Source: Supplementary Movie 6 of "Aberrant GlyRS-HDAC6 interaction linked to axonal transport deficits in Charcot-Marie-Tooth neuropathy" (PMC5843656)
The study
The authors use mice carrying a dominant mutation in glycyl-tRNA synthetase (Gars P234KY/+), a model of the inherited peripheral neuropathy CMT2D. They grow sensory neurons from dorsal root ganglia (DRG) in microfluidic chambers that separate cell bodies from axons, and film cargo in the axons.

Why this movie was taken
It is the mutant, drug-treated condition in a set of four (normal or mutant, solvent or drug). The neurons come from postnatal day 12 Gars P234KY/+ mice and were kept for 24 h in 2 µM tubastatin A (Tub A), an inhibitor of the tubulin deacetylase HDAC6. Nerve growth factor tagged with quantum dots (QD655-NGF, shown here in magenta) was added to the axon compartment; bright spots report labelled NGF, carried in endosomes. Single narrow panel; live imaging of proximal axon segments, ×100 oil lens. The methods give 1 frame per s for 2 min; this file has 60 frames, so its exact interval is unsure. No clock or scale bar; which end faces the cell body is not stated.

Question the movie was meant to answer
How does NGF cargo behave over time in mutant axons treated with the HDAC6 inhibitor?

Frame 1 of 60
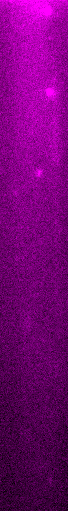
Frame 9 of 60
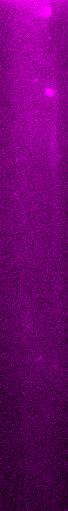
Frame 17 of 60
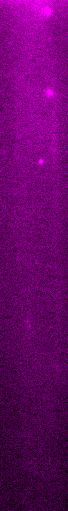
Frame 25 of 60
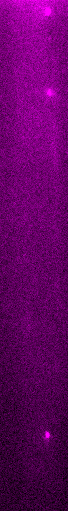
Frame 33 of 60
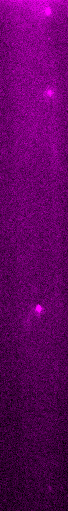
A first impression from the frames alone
Different endosomes seem to hesitate at the same places, up to 23 frames apart. The notes treat halts as events of single carriers. Compared by place, some coincide. The blinking carrier nearly halts around frames 15-16 at about 36% of the segment, and the first bright endosome nearly halts at frames 38-39 at about 36-37%. The innermost carrier is also slow over the first two frames, starting at about 34%. Further out, the blinking carrier is slow at about 57-59% (frames 11-12) and the bright endosome has its longest slow phase at about 60-63% (frames 31-34), just distal to the flickering fixed spot at about 57%. Inference: fixed features such as a docked mitochondrion, microtubule ends, a narrowing or a branch may set the pause sites. Against this, the second bright endosome passes both places at full speed, and the halting carriers are laterally offset from each other, so coincidence is possible.

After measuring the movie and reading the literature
Shared endosome slow spots not beyond chance
Two of five NGF-carrying endosomes slowed for one frame at the same point along an axon segment, 23 frames apart, but the leading one slows so often that one such match is expected by luck, and the other three passed at full speed.

What cannot be settled comes first: nothing marks mitochondria, microtubule ends or axon width, so the proposed cause is untested. Nor can these few tracks exclude one occasionally used site: a single site used by half the carriers was detected in only 33% of simulations.

In this mutant, drug-treated preparation, labelled NGF runs towards the top of the panel in irregular steps, typically 20-30 px per frame. With the Fig. 4 scale and 1 frame per second, that is roughly 3-5 µm/s. Of three proposed coincidences, one holds. The blinking carrier moves 3.3 px at 182-185 px in frames 15-16, and the bright carrier 6.7 px at 182-189 px in frames 38-39. The innermost carrier slows 10 px away, and the two distal slow stretches do not overlap. Both proximal slowings last one frame interval, and the carriers are 0.7-0.9 µm apart sideways. A microgroove appears to hold several fibres (Supplementary Fig. 5), so a shared axon is not certain.

Of five carriers crossing the proximal site, two slow and three pass at about 32-43 px per frame. The bright carrier slows so often that, with a 5 px margin, its slow stretches cover 18% of the segment. Shuffling steps gave one overlap against 0.35 expected (p=0.31); with all seven carriers, p was 0.52 or more in every setting. Rotating pause patterns agreed. Sites used by all or most carriers would usually have been detected (89-95% for one or two sites).

Two results lean the other way. Restricting the shuffle to the carriers that prompted the idea, with 2.5 µm slack, gave p=0.010-0.036. An automatic scan of this movie gave p=0.042-0.048 at the same slack against a uniform null, but 0.10 against moving spots, and nothing at tighter tolerance. These were among many settings tried.

None of five other movies shows clear clustering; SM2 reached p=0.035 in one setting that keeps its fixed-spot bands. This scan replaces an earlier, biased one.

Fig. 4b appears to plot this field; the paper measures speed and pause duration, not place. Vesicles pausing repeatedly at microtubule ends are already known.

My verdict: irregular slowing of individual carriers with one chance overlap, about 75%; one weak real site, about 20%. Claims extend only to this segment.

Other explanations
1. One real, weakly used local feature at about 184 px (microtubule end, docked organelle, narrowing): about 20%. For: B and C intervals overlap; a single half-used site would usually escape these tests. Against: one interval each, lateral offset 0.7-0.9 µm, 3 of 5 carriers pass at speed. Mechanism untested.
2. Uneven frame timing: about 4%. For: C's short steps recur through frames 20-39. Against: carriers in view together do not consistently slow together (C-D rho -0.26, n=6; C-E -0.29, n=8; D-E 0.43, n=13, p=0.14). Not testable at frames 15-16 and 38-39, where only one moving carrier was tracked.
3. Stage drift: about 1%; fixed spots hold still.

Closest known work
Nearest, opened in passages: PMC7873188. In C. elegans motor neurons, synaptic vesicle precursors repeatedly pause at the same axon positions, taken as microtubule ends, while most traverse (summed retrograde pause probability 0.24). Same: pausers and passers at one position. Differs: it required at least 5 pausing and 10 traversing vesicles per site; here 2 slow and 3 pass, in another cargo and organism. What is left as new: nothing demonstrated.
PMC9008462 (passages opened): QD-BDNF in DRG axons in microfluidic chambers, runs interspersed with pauses; cites Chowdary 2012 for NGF endosome pauses attributed to local axonal structures. Shared sites not found in passages read.
PMC6333918 (passages opened): late endosomes often pause on mitochondria in retinal axons; no mitochondrial label here.
PMC10645962 (passages opened): cargo jams at cytoskeletal intersections.
PMC11544082 (abstract opening only): signalling endosomes accumulate at the distal node of Ranvier in vivo.

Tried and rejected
Frame-timing jitter: not supported where testable. Drift, duplicates: none. Persistent fixed spot at about 291 px: not established. My first six-movie scan drew its null from detections that included the paused spots, which biased it towards finding nothing; a check replaces it with uniform and moving-spot nulls. Results: SM1 p=0.32-0.84, SM3 0.25-0.66, SM4 0.56-0.91, SM5 0.47-0.99, SM2 0.035-0.73, SM6 0.042-0.43. SM2's low value (30 pairs against 20.7, 4 px) includes its fixed-spot bands; without them p=0.215. In SM4 several stops near 354-357 px (frames 5-7, 21-34, 50-51) and 155-167 px are listed, but the movie as a whole shows no excess; a single site there is not excluded. Image injection into SM6 (2 sites, 3 visits each): all sites recovered, clustering detected in 25 of 25 runs at 4 px and 48% at 8 px. That shows power for bright, repeatedly used sites in this movie, not for faint ones or in crowded movies. Links of F, and of E and F around frames 46-48, are less certain.

